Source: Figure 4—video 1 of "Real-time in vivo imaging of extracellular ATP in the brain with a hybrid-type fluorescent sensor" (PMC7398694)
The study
The authors build a fluorescent sensor of extracellular ATP, ATPOS (a bacterial ATP-binding protein labelled with the dye Cy3), anchor it to the surface of neurons, and test it in vitro, on cultured neurons and in the cerebral cortex of living mice.

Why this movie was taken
It tests the sensor on ATP released by the brain itself. An anaesthetised C57BL/6 mouse had ATPOS complex injected into layer 2/3 through a cranial window. A tungsten microelectrode below the dura delivered a 1 s train of 100 µs pulses (200 Hz, 10 mA) to excite neurons. No apyrase (an ATP-degrading enzyme) is mentioned for this movie; a companion movie has it. Single wide-field view in pseudocolour: Cy3 (ATP-sensitive) over Alexa Fluor 488 (ATP-insensitive reference), relative to the pre-stimulus baseline (R/R0). Warmer colours presumably mean a higher ratio; no colour key is visible. Printed time is relative to stimulation onset, from -24 s to 564 s, about 3.3 s per frame on average. Scale bar 500 µm.

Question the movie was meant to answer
Does the extracellular ATP signal in the cortex change after electrical stimulation, and if so, when and where?

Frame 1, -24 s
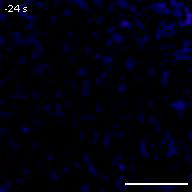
The cortex here is at rest, and extracellular ATP shows no organised change before stimulation. The field spans about 1.5 mm of living mouse cortex, where neurons, astrocytes, microglia and blood vessels share a narrow extracellular space. Cells hold millimolar ATP inside, but in brain tissue generally ectonucleotidases such as CD39 break down what escapes, keeping the outside level very low. ATP that does get out, through vesicles, membrane channels or damaged membranes, can act on P2X and P2Y receptors of nearby neurons and glia before it is degraded to ADP and adenosine.

ATPOS sits on neuronal surfaces in layer 2/3, so it reports ATP reaching the outside of the cells; dividing Cy3 by Alexa Fluor 488 corrects for uneven sensor loading. In 24 s, a one-second, 200 Hz train will drive neurons near the electrode, testing whether intense activity releases ATP, how far it spreads and how long it lasts.

For now the ratio stays near baseline across the tissue, with only faint, scattered patches, slightly stronger toward one corner. These are probably ratio noise or sparse labelling, though one frame cannot exclude small local fluctuations in ATP. Because each site is normalised to its own baseline, the low signal means little change, not absence of ATP.

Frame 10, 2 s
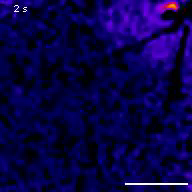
The cortex has responded within 2 s of stimulation onset. The ratio held at its flickering baseline until -2 s, then rose most strongly in one corner, presumably nearest the electrode, and more weakly for roughly half a millimetre around it. If this is ATP, diffusion from the tip cannot explain it: over 2 s ATP should travel only tens of micrometres in brain tissue. Neurons, and perhaps astrocytes, would have to release it locally as the train recruits them, through vesicles or channels.

A haemodynamic or movement contribution is also likely. Dark branches converge on the responding corner and look like surface vessels; arterioles can dilate within a second or two of neural activity, and blood absorbs the two dyes' light unequally. The hottest spot borders a dark patch, as tissue displacement would produce. The faint rise elsewhere could likewise be optical, so whether the signal persists and spreads will be the better test for ATP.

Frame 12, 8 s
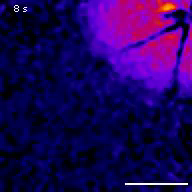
The cortex around the stimulation site is building up extracellular ATP after the train has ended: the Cy3/Alexa Fluor 488 ratio roughly fills a sector about 0.6-0.75 mm in radius by 8 s, strongest toward the presumed electrode. Continued release by neurons, possibly joined by astrocytes, could explain the growth, though slow ATP binding by the sensor could also stretch a brief release.

The responding area's edge moves outward by roughly 220-350 µm over these 6 s, about 35-60 µm/s, while the ratio within it climbs several-fold. ATP diffusion alone would not carry it that far; relay release is possible, but so is a graded field in which weaker, distant sites become detectable later.

The rise fills the parenchyma on both sides of the low-ratio vessels, favouring ATP over a vessel-confined artefact, although capillary blood-flow changes remain possible. The intense spot barely changes, as expected of displacement. More distant cortex keeps the small step it took at 2 s, so that step was more than a one-frame flicker; having arrived everywhere at once, it is probably optical or haemodynamic rather than ATP.

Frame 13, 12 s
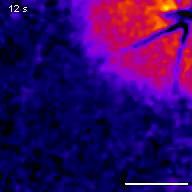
The cortex is still accumulating extracellular ATP about 11 s after the train ended, and the responding territory is expanding as it does so. The Cy3/Alexa Fluor 488 ratio climbs across the whole sector, while its outer edge advances about 90-130 µm in 4 s, roughly 25-35 µm/s. The strong signal advances further, by about 170-210 µm, and now reaches close to that edge, so the border has steepened. Diffusion could account for only part of this advance, and not for a rise over hundreds of micrometres at once, so neurons or astrocytes there are probably still releasing ATP faster than ectonucleotidases remove it. Slow sensor binding remains an alternative for the rise within the sector. The peripheral gain also fits cell-to-cell relay, without proving it.

The outer vessel segments now look less dark, probably because surrounding signal scatters over them; a change in vessel calibre is also possible. The intense spot has now brightened along with neighbouring parenchyma, so displacement alone no longer explains it as well as I suggested. Distant cortex stays near baseline.

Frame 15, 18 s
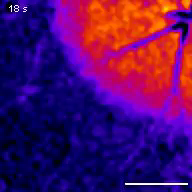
The cortex keeps recruiting quiet tissue into the response, and the rise in extracellular ATP now looks like a travelling front. Its edge advances about 160-200 µm between 12 and 18 s, roughly 25-35 µm/s, much the same pace as over the previous 4 s. Behind it, the Cy3/Alexa Fluor 488 ratio climbs again, to a broad, fairly uniform high.

Diffusion from the earlier margin would probably carry ATP well under 100 µm in 6 s, and would flatten the border; here it sharpens further as tissue that was near baseline at 12 s responds strongly. That weakens the graded-field and slow-binding explanations I raised earlier and favours cell-to-cell relay. ATP acting on P2Y receptors could drive calcium waves and further release in astrocytes; in culture such waves run at about 9-23 µm/s and slow as they spread (PMC5640625). A spreading depolarisation, carried by potassium and glutamate at a usual 3-5 mm/min, or about 50-80 µm/s (PMC6734429), is equally plausible, but membrane potential is not reported here, and its blood-volume changes could add to the ratio.

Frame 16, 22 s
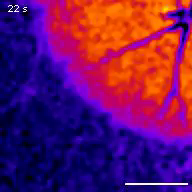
The cortex is propagating the response in a regenerative way: the ATP front advances another 100-150 µm or so in 4 s, roughly 25-40 µm/s, about as fast as over the previous interval. A diffusing pulse would slow and fade with distance. Here, tissue that was at baseline at 18 s already shows a strong Cy3/Alexa Fluor 488 rise, while the border stays narrow and continuous, so newly reached cells are probably releasing their own ATP.

Behind the front, the high-ratio zone widens outward, but the tissue nearest the presumed electrode gains little. Release there may be approaching balance with breakdown, or ATPOS may be nearing saturation.

The vessel branches and their fork stand out further from the electrode because the surrounding parenchyma has brightened, which again places most of the signal outside large vessels. The speed fits either a slow spreading depolarisation or a fast astrocyte wave, so it does not identify the relay.

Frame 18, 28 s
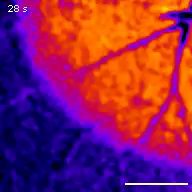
The cortex keeps recruiting new tissue: over these 6 s the ATP front advances about 160-220 µm, still roughly 25-35 µm/s, and now lies about 1.2 mm from the presumed electrode. Tissue at the edge 6 s ago has climbed to a high Cy3/Alexa Fluor 488 ratio, in places approaching that of the earlier core. Release therefore seems to be renewed at each site rather than diluted with distance, although sensor saturation could hide differences.

The core changes little while the rim takes several seconds to rise, reflecting the local pace of release, sensor binding or both.

The edge remains a smooth arc that neither runs ahead nor stalls along vessels, so blood flow is unlikely to carry the relay. In other preparations, ATP-driven astrocyte waves often fade within a few hundred micrometres; this distance tilts me toward a spreading depolarisation, with ATP released as cells depolarise and swell, though voltage or potassium recordings would be needed.

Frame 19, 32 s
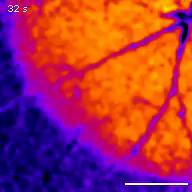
The cortex is still relaying the response outward: the ATP front advances roughly 110-145 µm in 4 s, about 28-36 µm/s, and lies near 1.3 mm from the presumed electrode, holding its earlier pace. Tissue that was at baseline at 28 s now shows an intermediate Cy3/Alexa Fluor 488 ratio, so newly reached cells are probably still adding their own ATP.

Behind the front, release continues to outpace clearance: the former rim joins the high plateau, and weaker patches within it fill in, making it more uniform. The intermediate rim is widest beyond the gap between the two main vessel branches, so cells there may release ATP more slowly or less strongly, though uneven sensor loading or noise could contribute.

A fine side branch now stands out as low ratio against that plateau, again placing the signal in parenchyma. No recovery has begun anywhere, including the tissue that responded first.

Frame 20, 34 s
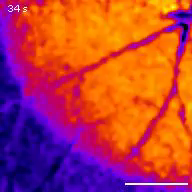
The cortex keeps relaying the response outward. In about 2 s the ATP front gains roughly 50-70 µm, an unchanged pace of about 25-35 µm/s. Cells just behind the edge continue to release ATP faster than it is cleared: the rim's Cy3/Alexa Fluor 488 ratio climbs and the high plateau extends into it, while the core barely changes and shows no recovery.

Fine low-ratio branches now stand out in the lagging rim between the two main vessels. They are probably small vessels, so part of the weaker signal I attributed to slower release may be vascular shadowing.

Just ahead of the front, a low-ratio streak replaces scattered dark spots. It may be a vessel changing calibre before the wave arrives, as can happen with spreading depolarisation, but one frame cannot exclude tissue movement or ratio noise.

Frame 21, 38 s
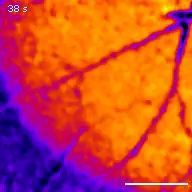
The cortex sustains the relay: over about 4 s the ATP front gains roughly 80-130 µm (20-30 µm/s) and now lies about 1.5 mm from the presumed electrode. Cells along the former edge keep adding ATP, as the lagging tissue between the main vessels climbs from an intermediate Cy3/Alexa Fluor 488 ratio toward the plateau, so this sector is delayed rather than unresponsive.

The low-ratio streak persists ahead of the front and aligns with a paler line inside the responding tissue. It is therefore probably one vessel crossing the boundary, rather than the noise I allowed for at 34 s. Its darkest stretch lies just beyond the edge, which would fit a calibre or blood-volume change before or during a spreading depolarisation, but the ratio measures neither.

Most of the core holds its plateau. Only the intense spot beside the electrode shrinks while the adjoining dark patch enlarges, more likely slight tissue movement than the start of ATP clearance.

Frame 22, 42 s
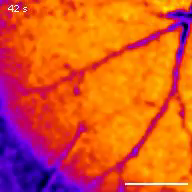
The cortex is still relaying the response outward after more than 40 s: the ATP front gains roughly 85-120 µm in 4 s (20-30 µm/s) and lies about 1.6 mm from the presumed electrode. Its steady pace and unchanged narrow edge so far from a one-second train again point to release renewed by each newly reached zone.

Cells behind the front keep adding ATP. The lagging tissue between the main vessels now approaches the plateau, closing most of its delay. Outer vessel branches appear as fine low-ratio lines there, because the parenchyma around them has risen.

The front has overtaken the inner part of the low-ratio vessel stretch, which is now less dark; its outer part stays dark just ahead of the edge. Scattered light from rising tissue could explain the lightening, so a calibre change remains a guess.

The core shows no recovery, and high signal has returned beside the electrode, supporting movement or noise rather than ATP clearance at 38 s.

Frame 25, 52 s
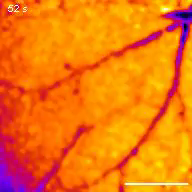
The cortex has relayed the response almost across the field: over 10 s the ATP front gains roughly 280-320 µm, still about 30 µm/s, and lies about 1.8 mm from the presumed electrode, leaving only the far corner near baseline. Cells behind it keep adding ATP, so the lagging tissue between the main vessels has joined the plateau.

The plateau is also creeping up, most clearly in the sector beyond the second main vessel branch. Extracellular ATP there is probably still rising slowly almost a minute after the train, so the sensor is not fully saturated as I had suggested it might be; a blood-volume change could also contribute.

The front has now overtaken the dark vessel stretch, which looks like the other low-ratio branches. Several fine branches are fainter, through light scattered from brighter parenchyma or through vessel narrowing, which spreading depolarisation can cause in mice. No recovery is visible.

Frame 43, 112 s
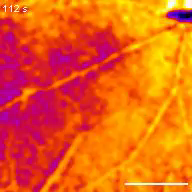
The cortex has completed the relay, peaked and begun to recover, from the far half inward. By about 72 s the final far corner had joined the plateau, and extracellular ATP averaged over the field was highest near 80 s. From about 92 s, the Cy3/Alexa Fluor 488 ratio fell at the far side and in patches along the upper vessel branch, some only about half a millimetre from the electrode, then dropped quickly across the far half by 112 s. Ectonucleotidases are probably outpacing a declining release there. Tissue nearest the electrode, recruited first, remains at its highest after about 100 s, whereas the far side falls after about a minute. Recovery therefore follows neither the order of recruitment after a fixed delay nor its exact reverse: the last-reached corner declines no earlier than tissue the wave crossed some 10-20 s before.

The large vessels also switch from low to relatively high ratio, broadly far end first, some before their surrounding parenchyma declines. Vessel narrowing or altered blood oxygenation, as accompanies spreading depolarisation, could cause this. Haemodynamics may therefore shape the parenchymal fall too, and vessel contrast was weaker evidence for a purely ATP signal than I had suggested.

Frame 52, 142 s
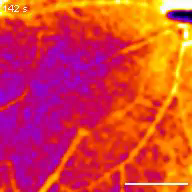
The cortex is now clearing extracellular ATP across most of the field, so breakdown by ectonucleotidases probably exceeds release well beyond the far side. The Cy3/Alexa Fluor 488 ratio falls further in the far half. Recovery also works back toward the electrode, very unevenly: in 30 s the margin of high signal hardly moves above the upper vessel branch, retreats about 400 µm just below it, and gives up more than 800 µm beyond, where the ratio sinks over a wide area. A decline so broad, patchy and without a sharp front fits local differences in clearance or residual release better than a second relayed wave. Tissue around the electrode stays high until about 132 s and only then begins to dim, perhaps because the strongest stimulation or electrode injury prolonged release there.

The large vessels behave differently. The upper branch breaks into segments, and its middle stretch fades into the parenchyma between about 132 and 142 s, while its ends and the lower branches stay high. Such abrupt, segmental change probably reflects vessel calibre or blood oxygenation, so haemodynamics may still be shaping the parenchymal decline.

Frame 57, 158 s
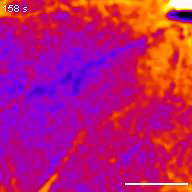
The cortex is clearing extracellular ATP faster in the middle and near tissue, which at 142 s still lagged. The Cy3/Alexa Fluor 488 ratio drops between the main vessels and beyond the second branch, and the high zone near the electrode shrinks by roughly 100-400 µm, depending on direction, in 16 s while also dimming. The fall is patchy and nearly simultaneous over hundreds of micrometres, consistent with local breakdown catching up with waning release. The far half declines more slowly.

The vessels change abruptly too. The second branch loses much of its outer length between about 144 and 148 s, then more toward the electrode. The upper branch turns low, and by 158 s traces a forked line into the far tissue. Returning vessel calibre or blood volume could explain this, possibly after constriction. Because nearby parenchyma falls at the same time, blood absorption may exaggerate the apparent ATP clearance.

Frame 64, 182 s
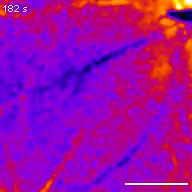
The cortex is now clearing extracellular ATP from most of the tissue near the electrode, the last stronghold of high signal. Between 158 and 182 s the high Cy3/Alexa Fluor 488 zone dims and breaks up in place, leaving one patch about 150-200 µm across and a strip beside the electrode. That pattern suggests local ectonucleotidase breakdown overtaking dwindling release. It also limits the injury or sustained release I suggested at 142 s to, at most, tissue close to the tip, where movement confounds the ratio. The far half falls only a little further and stays well above its resting level, at around 40% of its peak rise on the display, so clearance is slowing there.

The vessels keep reverting individually. The upper branch becomes a continuous low line reaching toward the electrode, the short high segment between the main branches disappears, and the outer length of the second branch, which had lost its high signal by about 148 s, reappears as a low line from about 170 s. The vessel between the two, further from the electrode, stays relatively high. Arteries and veins may be recovering calibre or oxygenation differently, so haemodynamics could still contribute to the parenchymal fall.

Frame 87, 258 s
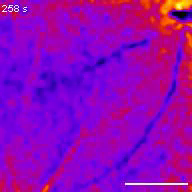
The cortex has nearly finished clearing the last pocket of high extracellular ATP, while the wider recovery has slowed to a crawl. The isolated patch near the electrode shrinks in place, flickers and is essentially gone by 244 s, so local breakdown has probably overtaken residual release there. Only tissue right beside the electrode keeps a high Cy3/Alexa Fluor 488 ratio, over a shrinking area, where injury or movement could sustain it.

Elsewhere the ratio falls modestly in 76 s, mostly in the half nearer the electrode, and stays at roughly 40% of its peak rise. Low-level release or unequal dye bleaching could leave such a residue; so could the prolonged low blood flow that follows spreading depolarisation (PMC6734429). Slow ATP unbinding is unlikely, because after a puff of ATP in this study's injection test ATPOS returns to baseline within about 100 s.

The second branch becomes a low-ratio line progressively toward the electrode, reaching it by about 218-232 s. Its own ratio must be falling, because the surrounding parenchyma is not brightening, which fits recovering calibre or oxygenation. The neighbouring high-ratio vessel hardly fades, so vessels still recover on separate schedules.

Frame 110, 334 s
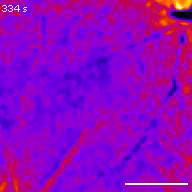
The cortex has settled into a near-steady state: averaged over the field, extracellular ATP shows no measurable fall over 76 s, and the parenchymal Cy3/Alexa Fluor 488 ratio stays at about 40% of its peak rise, well above rest. Only the half nearer the electrode still declines a little, and the high zone around the tip contracts by about a quarter, so local clearance continues there. A nearly flat residue fits low-level release balanced by breakdown, or a lasting change in blood volume or oxygenation.

The vessels are still readjusting. The upper branch keeps a clear low-ratio line until about 298 s, then breaks up and largely fades by 334 s. The second branch weakens more modestly: its outer length becomes patchier and its near segment fainter, but both remain traceable. With the parenchyma steady, their own ratios are probably drifting back toward baseline as calibre or oxygenation normalises. The neighbouring high-ratio vessel hardly fades, and a low-ratio line has become clear along one flank, as slight tissue displacement or a paired vessel would produce. Tissue beside the electrode borders a persistent dark patch, where injury-related release and displacement cannot be separated.

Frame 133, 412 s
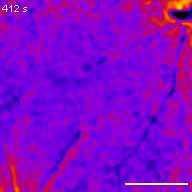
The cortex resumes a slow recovery of extracellular ATP after its near-steady stretch. Over 76 s the parenchymal Cy3/Alexa Fluor 488 ratio falls slightly, without a front but mainly in the half nearer the electrode; the far half hardly changes. The high zone beside the electrode also contracts a little. Slow clearance of the residue could do this, as could recovering blood volume, so the residue I described at 334 s is still decaying near the stimulus. A uniform baseline drift would not favour one side.

The second branch changes little: its low-ratio line is fainter than at 258 s but keeps about the same continuity through 412 s, apart from frame-to-frame gaps.

The neighbouring high-ratio vessel keeps its low-ratio line along one flank, and high signal increasingly flanks the near segment of the second branch on the same side. Such pairs suggest slight tissue displacement since baseline, although an artery-vein pair is possible, so this vessel's “lagging recovery” is uncertain. Tissue at the electrode remains high around its dark patch.

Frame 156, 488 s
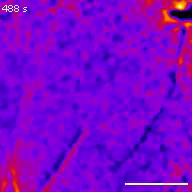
The cortex holds its late steady state, with extracellular ATP showing no renewed wave and little further clearance. The parenchymal Cy3/Alexa Fluor 488 ratio falls only marginally over these 76 s, and again nearer the electrode, so the decline seen by 412 s has almost paused. Low-level release balanced by ectonucleotidases could hold it there, but so could persistently altered blood flow or unequal dye bleaching. One train has therefore produced a single propagating episode so far.

The two main paired vessel lines keep the same polarity, low ratio on one flank and high on the same opposite flank. That shared direction strengthens slight tissue displacement over separate artery and vein recovery, though it does not exclude lasting calibre changes. The second branch's low-ratio line persists, varying mainly in continuity. Tissue around the electrode keeps high signal beside the dark patch, but over an area about a third smaller than at 412 s. That slow shrinkage fits fading injury-related ATP release, which still cannot be separated from movement.

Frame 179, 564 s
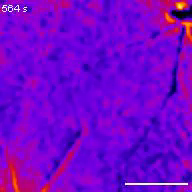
The cortex ends the recording still recovering slowly, with no second ATP wave nearly ten minutes after the train. The parenchymal Cy3/Alexa Fluor 488 ratio falls slightly further than over the previous 76 s, more in the half nearer the electrode than in the far half. It ends at about a third of its peak rise. Release and breakdown may be close to balance, although altered blood flow or unequal bleaching could also hold the residue there.

The vessel leading to the electrode keeps its paired lines. The near segment of its low-ratio line and the high-ratio flank beside it are both slightly stronger than at 488 s, fluctuating from frame to frame, while the outer length grows fainter. Displacement could strengthen both flanks together, and a calibre or blood-volume change remains possible.

Tissue at the electrode never fully recovers, but its high zone has shrunk by about another third since 488 s, leaving injury-related ATP and movement unresolved. Overall, one brief train triggered a single propagating, slowly cleared episode, but confirming how much was ATP needs the apyrase comparison.

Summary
Cortical cells keep extracellular ATP low because ectonucleotidases degrade what escapes; ATPOS on neuronal surfaces reports changes as a Cy3/Alexa Fluor 488 ratio. At rest the ratio only flickered. By 2 s after stimulation onset, tissue nearest the presumed electrode responded, and by 8 s the rise filled a sector about 0.6-0.75 mm in radius. From then on its edge advanced at a nearly constant 25-35 µm/s, sharpening into a narrow front by about 18-22 s, reaching about 1.6 mm from the electrode by 42 s and filling the far corner by about 72 s. Such steady advance without dilution implies that newly reached cells renewed the signal, probably by releasing ATP during a spreading depolarisation or astrocyte wave.

The field-wide signal peaked near 80 s. Recovery began around 92 s in the far half and along one vessel, then worked back unevenly toward the electrode, where tissue began to fall only after about 132 s; most tissue had declined by 182 s. Breakdown probably exceeded release by then. Parenchyma kept about 40% of its peak rise on the display at 258-334 s and a third at 564 s, while vessels changed separately. No second wave appeared.

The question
Yes: the ATP-sensitive ratio rises after stimulation, but the movie only partly shows that all of this is ATP. Its timing and spread are clear. The -24 s frame shows quiet tissue, 2-12 s the local response and early spread, 18-52 s the travelling front, 92-182 s most of the recovery, and 258-564 s a slowly decaying residue with persistent but shrinking signal at the electrode.

Parenchymal recruitment across vessel territories favours ATP. However, vessel ratios change strongly, and blood absorption, movement or other wave-related changes could contribute. In the companion apyrase movie the first local rise appears only at about 8 s, the peak is about a third lower and the residue almost vanishes by about 430 s, as expected if much of the signal is ATP. A wave still crosses that field at about 25-40 µm/s, and vessels again turn high. It is another recording, with no colour key to confirm the same scale, so incomplete ATP removal and an ATP-independent component cannot be separated. In the study's local injections, ATP but not vehicle raised the ratio. One recording without a non-binding sensor or an unstimulated control cannot settle the rest, nor identify the releasing cells.

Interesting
1. The wave crosses at least 1.6 mm at about 30 µm/s, or 1.8 mm/min. That is slower than the 3-5 mm/min usually quoted for spreading depolarisation (PMC6734429), but faster and much farther-reaching than astrocyte calcium waves in culture, about 9-23 µm/s (PMC5640625). A slow spreading depolarisation seems likelier; I am moderately confident. Its persistence at similar speed with apyrase suggests that ATP may be released by the wave rather than carry it; elsewhere, P2X7 block did not change the speed of spreading depression (PMC11267761). DC potential, potassium and astrocyte calcium recordings, with NMDA-receptor or P2Y blockade, could distinguish them.

2. Tissue reached first recovers last: the ratio stays above half its rise for about 70 s in the far corner against nearly two and a half minutes near the electrode. Release may last longer, or clearance be weaker, near the stimulus. The trend is clear but not an exact reversal, and its cause is uncertain. Moving the electrode, inhibiting CD39 and measuring ATP puffs locally would test whether it follows the stimulus or the tissue.

3. Large vessels switch from low to high ratio from about 88-92 s, then revert on separate schedules. This could reflect constriction and altered oxygenation, though paired flanks suggest some displacement. I am fairly sure of the switch, not its mechanism; it also occurs with apyrase, which argues against ATP as its source. Vessel-diameter imaging, blood-oxygen measurement and an ATP-insensitive sensor would help.

